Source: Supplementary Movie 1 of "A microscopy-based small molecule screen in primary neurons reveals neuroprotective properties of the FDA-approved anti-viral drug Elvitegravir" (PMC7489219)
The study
The authors screen small molecules on primary mouse cortical neurons exposed to a toxic dose of NMDA, which activates NMDA-type glutamate receptors, and examine selected compounds further.

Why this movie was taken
To follow mitochondrial membrane potential in living neurons. Cultures from newborn mice (about 10-12 days in vitro) were loaded with TMRE, a cationic dye whose fluorescence reports mitochondrial membrane potential. Four labelled panels: untreated (top left), NMDA (top right), NMDA + Dutasteride 10 µM (bottom left), NMDA + Elvitegravir 10 µM (bottom right). Compounds were added 20 min before 30 µM NMDA. Colour is a false-colour intensity scale, apparently dark blue/black for low and yellow/white for high. Image stacks were aligned and shown at equivalent contrast. Widefield fluorescence, 10x objective, one field per well, one image every 30 s for about 20 min. The printed clock runs from 2.0 to 19.5 min, probably counted from NMDA addition. No scale bar is visible.

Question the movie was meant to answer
How does the TMRE signal behave over time in each of the four conditions, and do the conditions differ?

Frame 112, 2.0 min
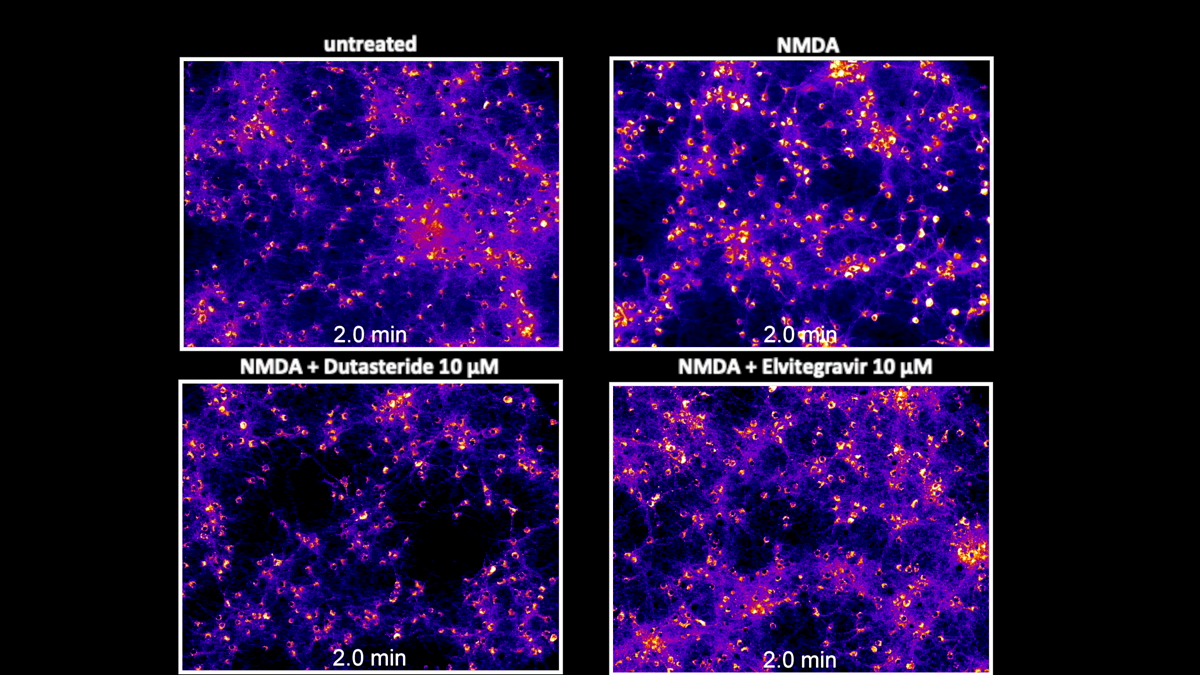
Mouse cortical neurons, grown into a synaptic network, hold their mitochondria polarised in all four wells. Respiratory chains pump protons out of the matrix, and the resulting negative-inside potential drives ATP synthesis and draws in cationic TMRE. The dye therefore marks rings and crescents of perinuclear mitochondria around dark, mitochondria-free nuclei, with a fainter mesh from mitochondria in neurites, plus some diffuse dye.

The experiment tests how this potential withstands excitotoxic load. In other work, NMDA receptors opened by agonist admit Ca2+ and Na+; mitochondria take up the Ca2+ through the uniporter, which dissipates the potential and, under overload, can open the permeability transition pore, while ion pumping raises ATP demand. The question is whether dutasteride or elvitegravir changes that course.

If the clock counts from NMDA addition, receptors have already been active for about two minutes, yet somata in the NMDA well still retain strong, ring-shaped signal, so no general collapse has occurred. A few somata there are bright throughout, perhaps rounded or stressed cells, but without an earlier frame this cannot be attributed to NMDA. Neurons are unevenly clustered, and the dutasteride field has large cell-poor gaps, so each well is best compared with its own start. TMRE also responds to plasma-membrane depolarisation, which NMDA itself causes.

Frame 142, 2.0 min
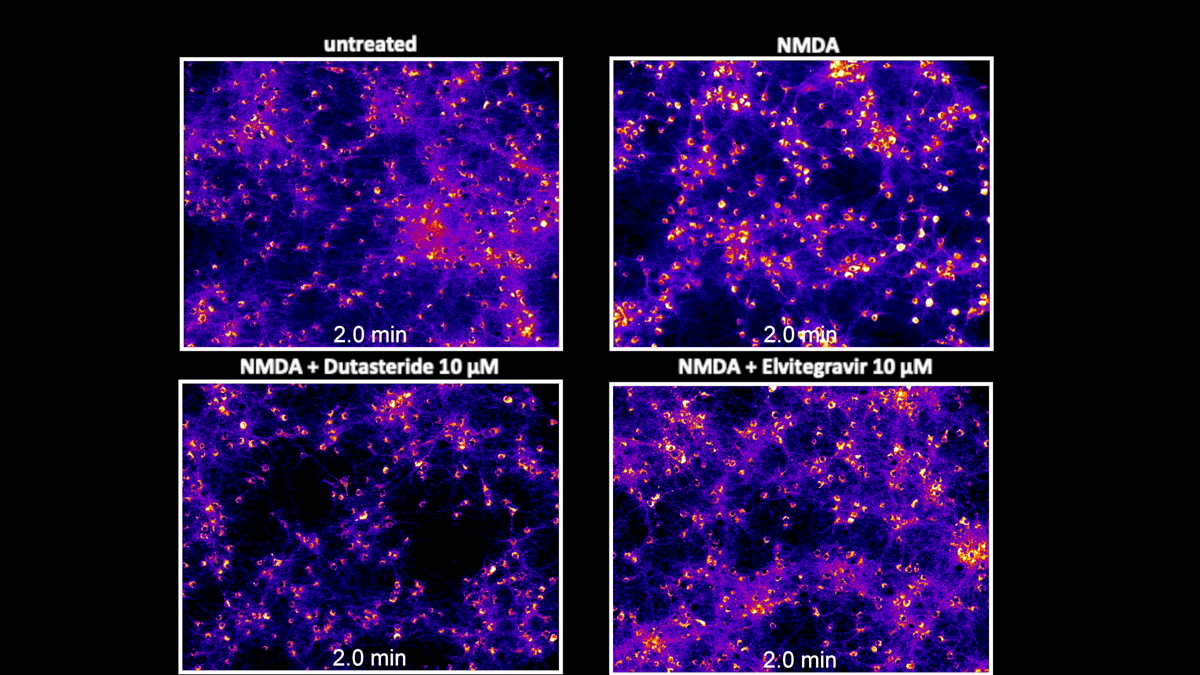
The neurons show no change here, and none could be expected: the printed clock still reads 2.0 min in all four wells, so this is most likely the same acquired image held on screen. The perinuclear TMRE rings, the fainter neurite mesh and the few uniformly bright somata in the NMDA well are the same cells at the same strength. This stillness therefore cannot be read as mitochondria resisting NMDA, or as protection by dutasteride or elvitegravir.

What the image does fix is each well's starting point. Mitochondria in the somata are still charged in every condition, so any later loss of ring signal relative to this state can be followed within its own well, with the untreated culture showing how much drift comes from dye bleaching or leakage alone.

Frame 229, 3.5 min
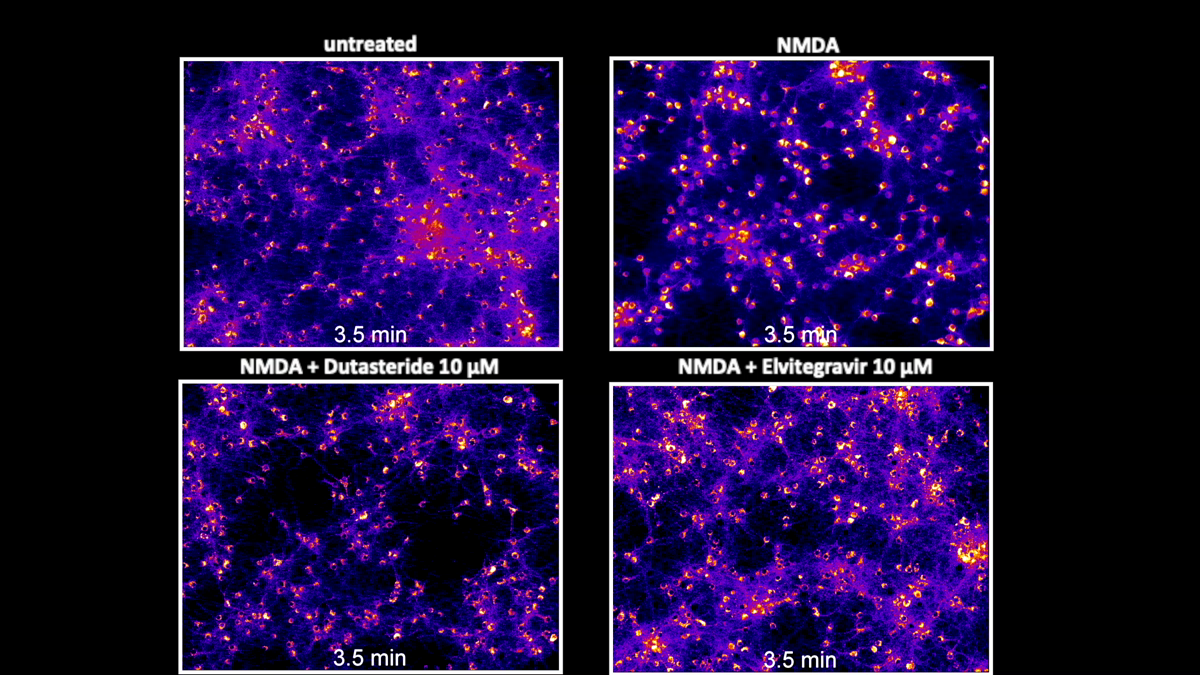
Neurons exposed to NMDA alone empty their processes almost at once, while their somata split. Most of the mesh loss in these 90 s comes in the first 30 s (signal between somata falls by about a quarter), and little more goes afterwards. In that same step many somata brighten. By 3.5 min about two in five are brighter than at the start and a similar share are dimmer, including the uniformly bright ones, which were probably already releasing dye.

Sudden loss from thin processes with brightening somata fits plasma-membrane depolarisation, which lets dye leave high-surface processes fast and can raise somatic signal if TMRE is self-quenched. In cortical neurons loaded with quenched dye, glutamate gave such a small early rise (PMC9313431). It need not mean that dendritic mitochondria fail first: in other cortical cultures the initial NMDA-induced depolarisation was similar in both compartments and the later one weaker in dendrites (PMC4547083). A focus shift could add to the mesh loss.

The untreated network barely changes, so bleaching is unlikely. Neurons given dutasteride or elvitegravir keep their rings and mesh, with slight somatic brightening, clearest with elvitegravir. Direct mitochondrial protection or reduced ion entry could each explain this.

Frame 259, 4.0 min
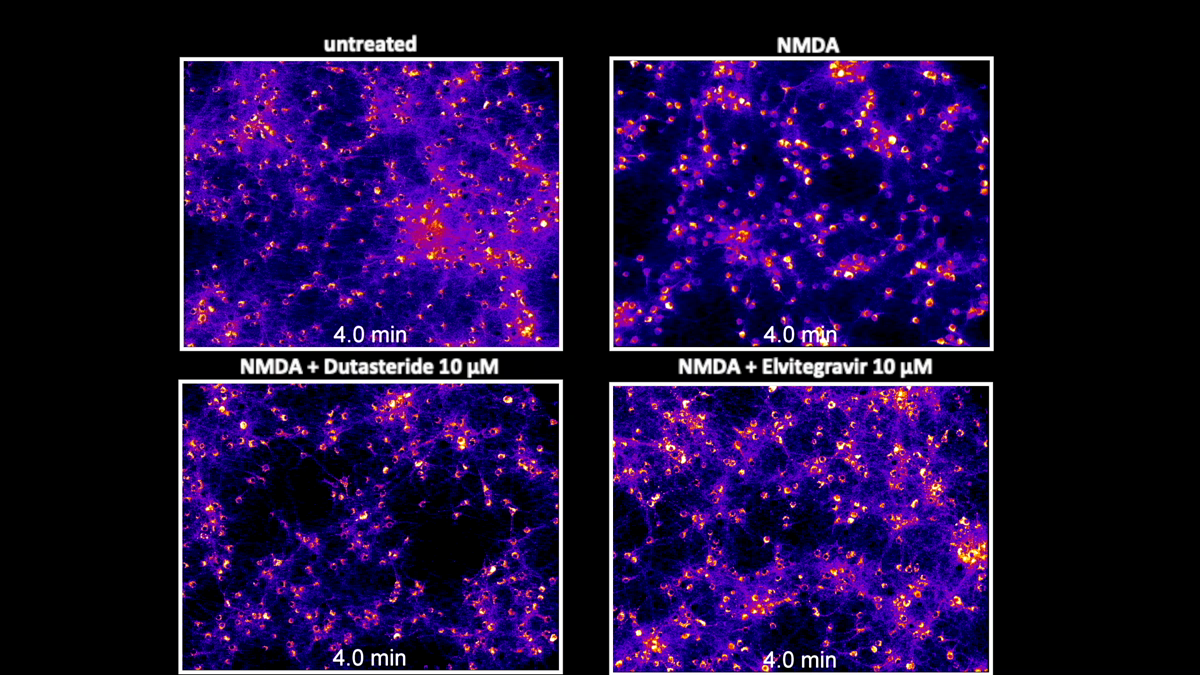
Neurons given NMDA alone now lose dye mainly from their somata. In this 30 s step nearly two thirds of somata dim appreciably and the typical soma falls to about four fifths of its starting signal, one of the steepest steps so far, while the already thinned mesh barely changes. Perinuclear crescents persist in many cells, so part of the somatic mitochondrial pool is still charged. Hazy, weakly labelled somata sit beside strongly labelled neighbours, so cells sharing the same NMDA bath differ in timing. Differences in receptor number, Ca2+ handling or respiratory reserve could explain this.

No single field-wide collapse occurs. That fits progressive ion loading, but it does not exclude pore opening staggered among cells, because dye freed from mitochondria leaves the soma slowly and would smooth an abrupt event.

Neurons given elvitegravir keep their network while more somata brighten slightly, and one in eight now exceeds its starting signal by a quarter. Untreated neurons and those given dutasteride show no clear change, so the loss with NMDA alone still stands apart.

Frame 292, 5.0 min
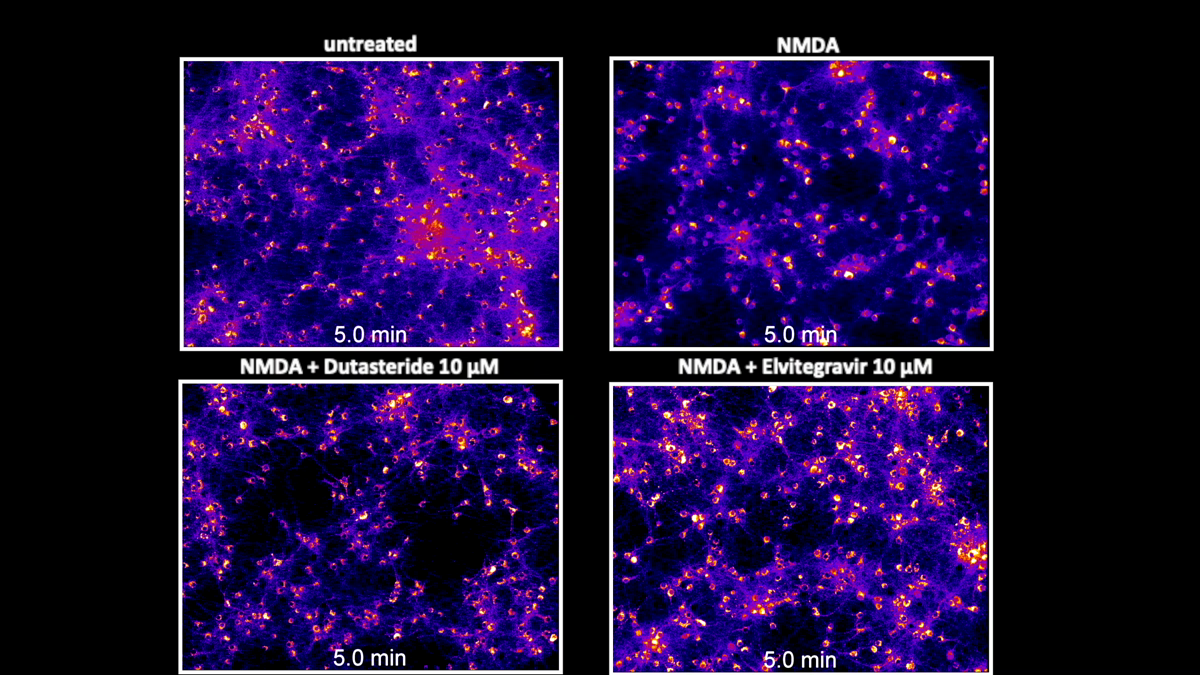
Neurons given NMDA alone keep losing dye from their somata: over this minute most cells dim, perinuclear crescents weaken into faint bodies, and the typical soma falls to about half its starting signal. Mitochondrial Ca2+ uptake outpacing proton pumping would explain this, though plasma-membrane depolarisation contributes an unknown share.

Neurons given NMDA plus elvitegravir intensify the brightening that had been building in small steps. About a third of somata now exceed their starting signal by a quarter, some become more evenly filled, and the mesh between them begins to thin. Nuclei that were dark gain signal too. Neurite thinning with somatic brightening resembles the first minute in NMDA alone, so this is probably a delayed NMDA response. If TMRE is concentrated enough to self-quench, dye leaving partly depolarised mitochondria would brighten and spread over the nucleus. Hyperpolarisation would explain brighter rings but not brighter nuclei or fading neurites; rounding of the soma could add some blur. Most rings persist, so there is no collapse.

Untreated and dutasteride-treated neurons hold steady, so the NMDA-alone decline is not general dye loss.

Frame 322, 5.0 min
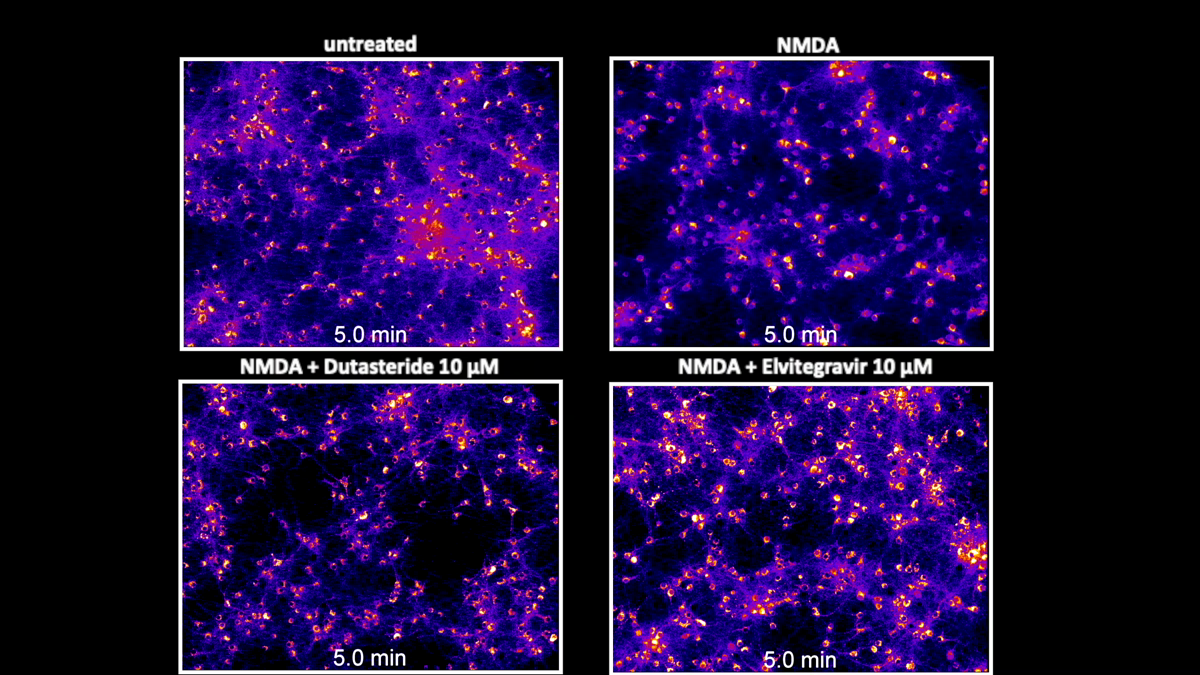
The neurons show no change here: the clock still reads 5.0 min and every soma and neurite matches, so this is most likely the same acquired image held on screen. The NMDA-alone decline has therefore not paused, and the brightening with elvitegravir has not been shown to last any longer.

The held image does refine the last note. Many dimmed somata in NMDA alone are not fully even; they keep a brighter cap of dye to one side, so part of their mitochondrial pool probably remains polarised. With elvitegravir, most bright somata still surround a darker nucleus, but the nuclei are typically about a third brighter than at 2.0 min, while untreated nuclei have hardly changed. A nucleus darker than its rim therefore does not exclude dye release: partial release would brighten the cytosol and nucleus while some dye stays in mitochondria. A few cells are already evenly filled.

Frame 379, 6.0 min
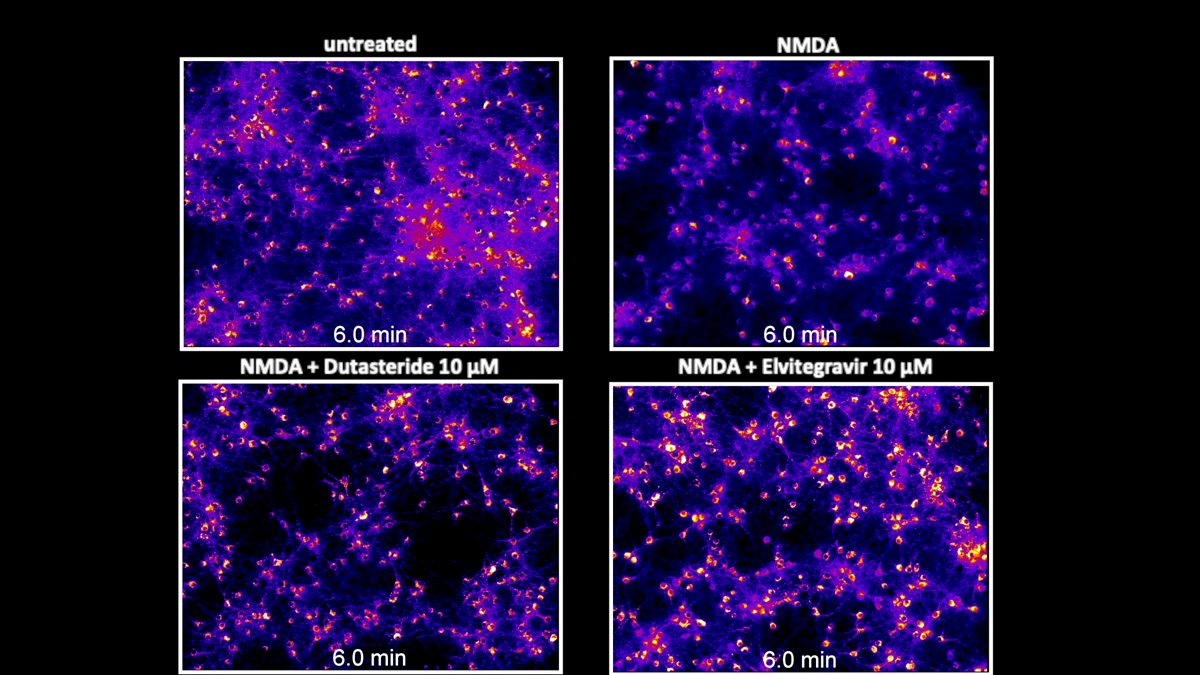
Neurons given NMDA plus elvitegravir now separate into two responses: about a third of somata brighten further as thick rings or filled bodies, while about a fifth dim, some becoming evenly filled, and the mesh between them thins again. The dimming cells have probably passed their bright stage and lost much of their mitochondrial potential. Nuclei keep gaining signal, and roughly one soma in eight now has a nucleus as bright as its rim. Dye is therefore probably spreading from mitochondria into the whole cell body, although somatic rounding could overlay mitochondria on the nucleus. Neurite loss ahead of somatic loss also matches NMDA alone, so a delayed NMDA response is more likely than hyperpolarisation.

Neurons given NMDA alone dim further, and about two thirds of somata are now below half their starting signal with only scattered bright crescents, which fits continuing ion load without recovery. Untreated and dutasteride-treated neurons keep their rings and mesh; a few dutasteride-treated somata brighten, but none is clearly lost.

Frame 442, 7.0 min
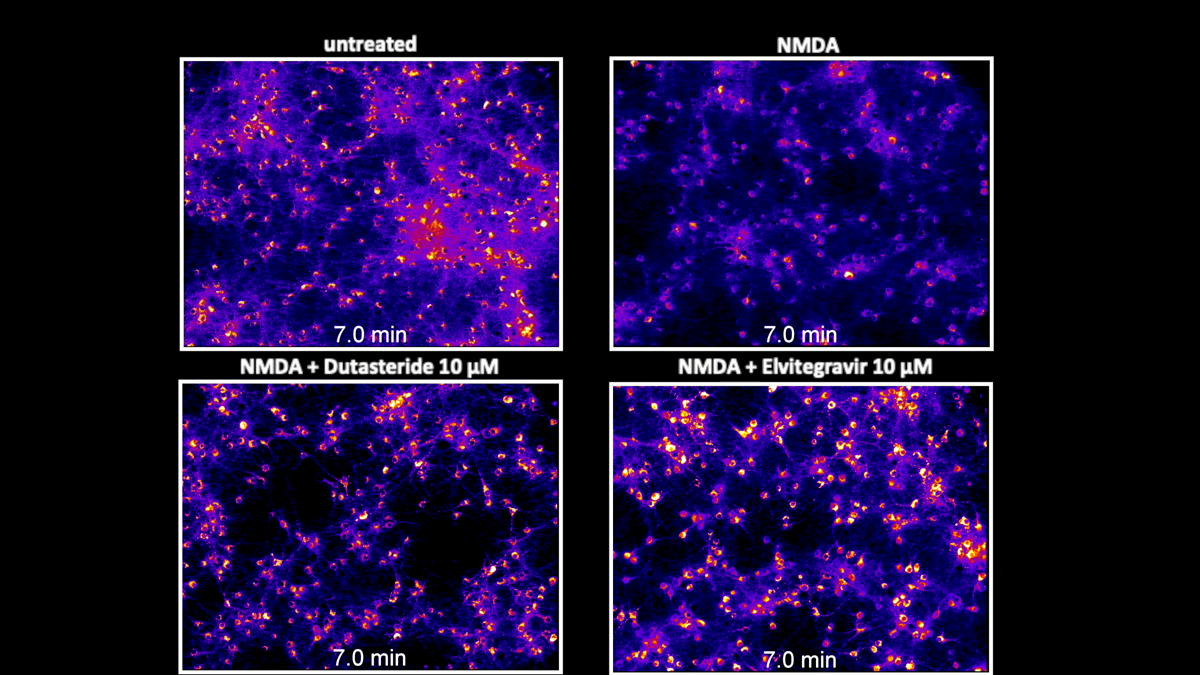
Neurons given NMDA alone continue to lose TMRE, more slowly as less remains: about four in five somata are now below half their starting signal, and several remaining bright crescents have weakened. A few cells still keep strong caps of dye. They may have fewer NMDA receptors, better Ca2+ clearance or a larger starting load, or they may not be neurons. Nothing recovers, so the ion load probably still exceeds what proton pumping can offset.

Neurons given elvitegravir remain mixed, but dimming now outnumbers brightening. The mesh thins again, more than a third of somata fall, and about a quarter still brighten. Cells that brightened early and filled their nuclei are among those now fading. That order, bright and filled before dim, fits dye released from mitochondria and then lost from the cell.

Neurons given dutasteride make their first clear change: about one soma in eight brightens and the mesh thins slightly. This resembles the opening stage with elvitegravir, two to three minutes later and much weaker. Untreated neurons show no such change.

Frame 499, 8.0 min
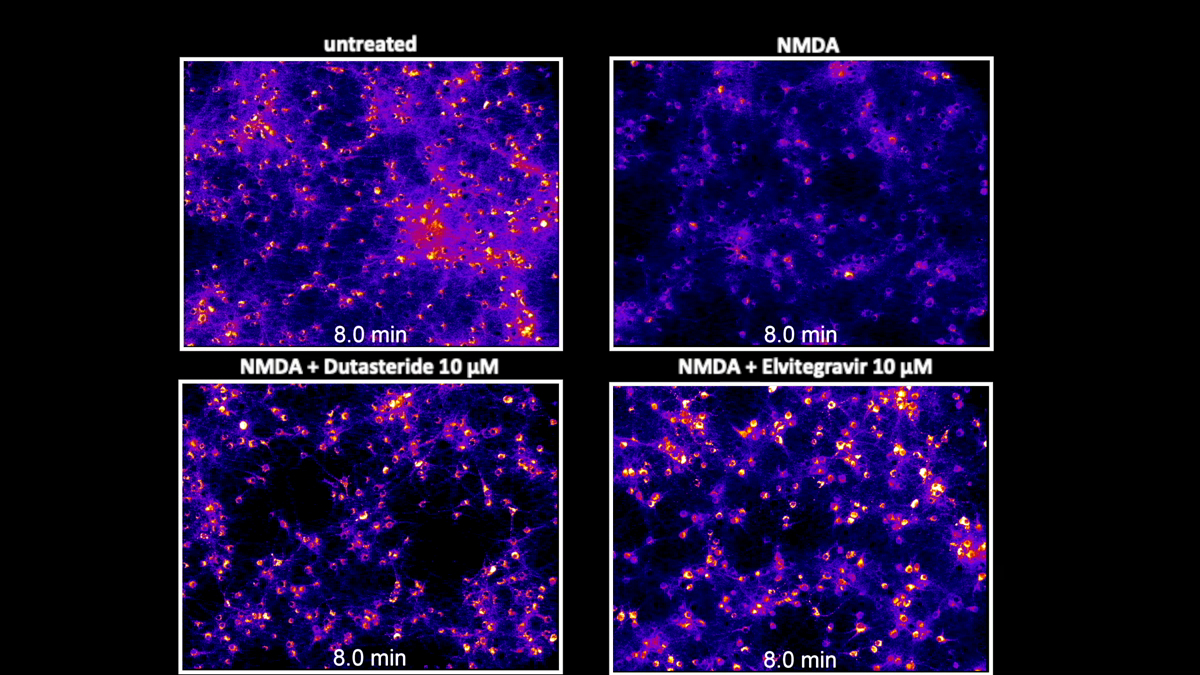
Neurons given NMDA plus elvitegravir diverge further, at a similar rate in both 30 s steps. More than half of the somata dim, many into evenly filled bodies, while about a fifth still brighten, some intensely, and in a few the dark nucleus is hard to make out. The dim cells have probably lost much of their mitochondrial potential. The filled bright cells are probably at an earlier stage, with mitochondria releasing concentrated, quenched dye into the cytosol and nucleus; rounding of the soma could also hide a nucleus. Many neighbours still keep clear rings, so cells fail one by one, which fits differing ion loads or reserves.

Neurons given NMDA alone dim slightly more, and even the strongest remaining crescents weaken, so the resistant minority is now losing charge too. Dutasteride-treated neurons mostly keep their rings and processes, but individual cells now move: nearly one in ten dims and a similar share brightens, so the population average conceals the first losses. Untreated neurons hold steady.

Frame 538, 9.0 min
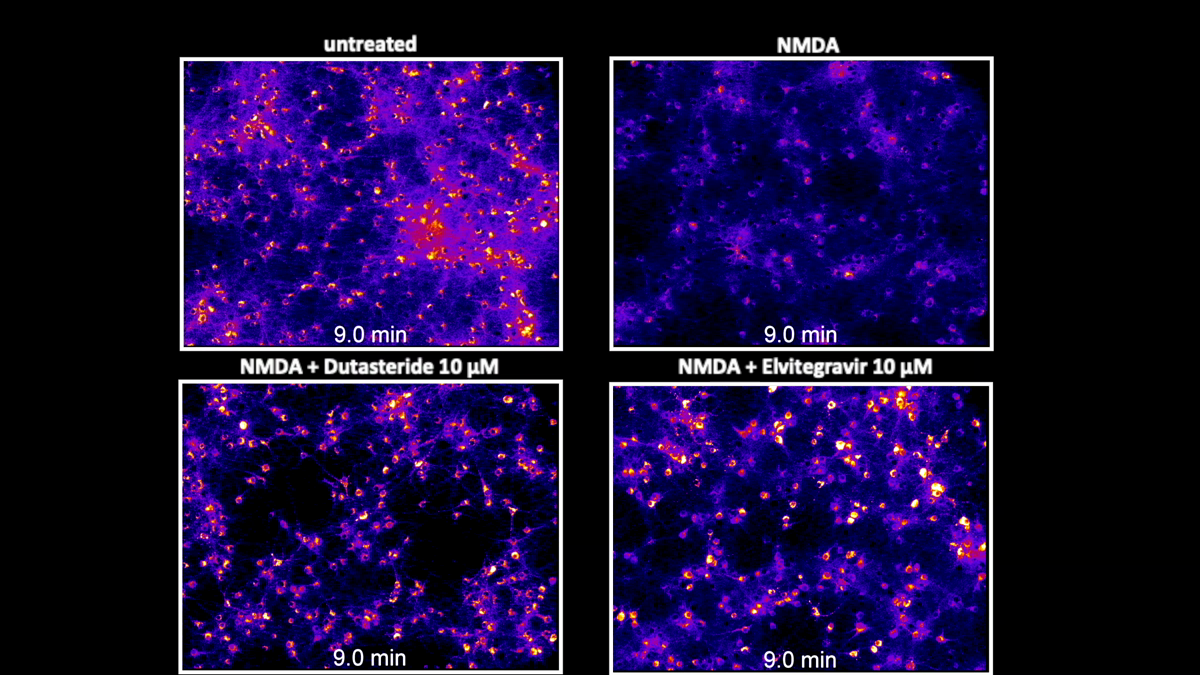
Neurons given NMDA plus elvitegravir continue to lose mitochondrial dye cell by cell. Over this minute the neurite mesh thins again and more than half of the somata dim, including some in the clusters, so over a quarter are now below half their starting signal. This strengthens the reading of a delayed NMDA response: elvitegravir seems to postpone loss rather than prevent it in all cells.

Many of the brightest somata have not yet faded, and about a fifth brighten further; many still show a darker nucleus. Cells that brightened earlier have already filled and faded, so the later bright cells are probably entering the same sequence, although some could be strongly polarised survivors.

Neurons given NMDA alone lose only a little more, probably because little mitochondrial dye remains; a few weak crescents persist. Untreated neurons hold steady. Dutasteride-treated neurons still have near-starting somatic signal on average, but about one in seven dims and one in eight brightens, and their mesh keeps thinning. Hardly any soma has yet lost half its signal, so this is an early stage of change rather than full stability.

